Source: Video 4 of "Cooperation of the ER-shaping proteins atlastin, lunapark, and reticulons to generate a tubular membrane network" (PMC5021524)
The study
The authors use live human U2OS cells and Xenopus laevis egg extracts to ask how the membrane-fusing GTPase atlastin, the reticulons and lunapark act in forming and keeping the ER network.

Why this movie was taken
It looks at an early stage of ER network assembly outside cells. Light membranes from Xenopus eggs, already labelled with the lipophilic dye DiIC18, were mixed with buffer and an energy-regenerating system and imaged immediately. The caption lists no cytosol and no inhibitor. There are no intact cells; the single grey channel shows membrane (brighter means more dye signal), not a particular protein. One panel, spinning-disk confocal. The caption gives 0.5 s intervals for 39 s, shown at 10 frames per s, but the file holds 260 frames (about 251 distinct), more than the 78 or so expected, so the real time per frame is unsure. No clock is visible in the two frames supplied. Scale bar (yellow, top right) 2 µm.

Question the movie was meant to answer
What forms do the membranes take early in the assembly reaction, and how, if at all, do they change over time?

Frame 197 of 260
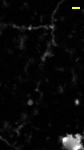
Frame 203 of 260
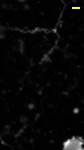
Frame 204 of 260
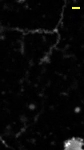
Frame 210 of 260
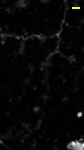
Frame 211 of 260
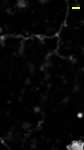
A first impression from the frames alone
The main junction may slide along a continuous tubule toward a bead, rather than only riding the flow. Seen, as rough by-eye distances against the scale bar: the inner bright spot is about 5-6 µm from the node near 197-203, about 4-5 µm at 211-217, about 3 µm at 231-238 and about 2.5 µm at 252-260. Between 211 and 260 the inner-to-outer bead spacing stays near 9-10 µm, so the shortening seems concentrated next to the node. From about 243 a stub extends past the node, and by 260 the beaded arm runs on about 2 µm beyond the upright arm's attachment into a hooked end. Inference: the upright arm's attachment may have slid along a tubule made of the beaded arm and trunk. Junction sliding is known in cellular ER; here no cytosol or inhibitor is listed, so lateral membrane fluidity and thermal motion might be enough. The earlier notes treated this as slack or tilt. Tilt of the near segment, a moving fold, or loss of bead identity (especially 212-217 and 238-248) could give the same trend.

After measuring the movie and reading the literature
Bright spot appears to merge into tubule junction
In one cell-free ER movie, a bright spot on a membrane tubule moves into a three-way junction and seems to merge with it, and the spot seen near the junction afterwards is probably a different one, so the spots do not show that the junction slid steadily along the tubule.

This rests on one event at one junction in one movie. Three tests cannot be run here: depth (no z-stack), membrane passage through the junction (no local label), and repetition (neither other movie opened can resolve it).

Early ER assembly from Xenopus egg membranes gives long thin tubules that meet at three-way junctions. The first reader saw a bright spot on one arm get closer to the main junction and suggested that the junction slides along a continuous tubule.

The approach is real. I located the junction in frames 197-260 and straightened the arm into kymographs. The spot is about 5.5 µm away at 197, near 4.4 µm until 222, and about 2.0 µm at 236-238. The movement is late and fast, not steady.

It does not end with the same spot clearly resting at 2.5 µm. The bright peak reaches the junction at 240-242, and from 244 a clear peak lies about 3 µm out. I tested the identity. A path into the junction scores better (mean 18.4) than one that stays on the arm and becomes the later spot (13.0), but the junction is always bright, which favours the first. A faint mark at 17-18 px is another possible source of the later spot. A new spot is therefore likely, not proven.

Sliding predicts that everything on the arm nears the junction together. Between 227 and 236 three marks do, by about 1 µm, which supports a small amount of sliding or shortening. After 231 one mark, possibly an overlying object, holds 7.5-7.7 µm while the bright spot closes. The spacing between inner and outer spots is near constant until 239, as first reported, then breaks. The stub turns into the trunk in 250-256 and is probably trunk coming into focus.

My best explanation, at about 50%, is a local fold or thickening that ran into the junction. Signal falls on the arm and rises at the junction and its other branches, but focus changes too. The cause is untested.

In Video 3 one branch point appears to slide up to about 2.7 µm in 2 min, by eye and under perfusion. The nearest known work describes tension-driven junction sliding in living cells, and free flow of edges through junctions is already proposed. The source paper's Fig 4A stops before the event, Fig 3 marks only detachment or breakage, and the other extract figures viewed do not show it. What is left as new is one suggestive sequence of ordinary membrane fluidity, of low interest.

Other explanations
1. Junction slides along a continuous arm-plus-trunk tubule (first reader). For: common approach of about 1 µm over 227-236 by all three marks; faint signal 5-7 px onto the trunk side at 245-249, as a crossing bead would give; a sliding junction in Video 3. Against: after 231 the third mark keeps its distance while bead 1 closes and the outer bead also closes; a steady approach to 2.5 µm does not hold. About 15% as main cause; up to about 1 µm contribution not excluded.

2. Succession of folds, or bead 1 partly retained as the later bead. For: split and elongated spot, and the bead 1-to-later-bead path that avoids the node remains possible (mean 13.0). Against: that path weakens to 5.6 at 243 and needs an outward jump of about 8 px in 3 frames. About 25%.

3. Tilt or focus as main cause. For: the outer bead sharpens. Against: losing nearly 3 µm of a 14 µm chord by tilt needs about 8 µm of depth while the arm stays visible (inference). About 7%.

4. In-plane slack. Against: tortuosity from x=14 to node is about 1.03 before, 1.015-1.025 after; sub-resolution folding is not excluded. About 3%.

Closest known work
Nearest: PMC11494354 (passages opened), ER as an active liquid network. Same: tubule junctions are mobile, tension drives sliding and length loss; COS7 junction mobility about 0.03 µm/s. Different: living cells, and no bead merging into a junction in the passages read. Left as new: one image sequence, without added cytosol, of a bright spot reaching a junction at about 1.3 µm/s.

PMC8741771 (passages opened): junction mobility enabled by network edges flowing freely through junctions, ER given as example; keratin theory, no such imaging in the passages read.

PMC8355327 (passages opened): ER tubule contour dynamics in cells, thermal plus active distortions; no bead-to-junction event in the passages read.

PMC11643642 (passages opened): models luminal flow from contracting tubules, junctions and sheets; no imaged bead in the passages read.

PMC5021524 (passages opened): source paper; Video 3 appears to show a sliding branch point that the passages read do not discuss.

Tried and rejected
No duplicate frames at a low threshold. Outer-bead positions before about frame 208 rejected, bead off or at the image edge. Trunk length not measured: its path is unreliable where dim (230-245). Band intensity rejected as proof of membrane transfer (focus). The earlier statement that the later bead is certainly a different one was withdrawn after the link test. The third mark may be an overlying object and carries only part of the argument.

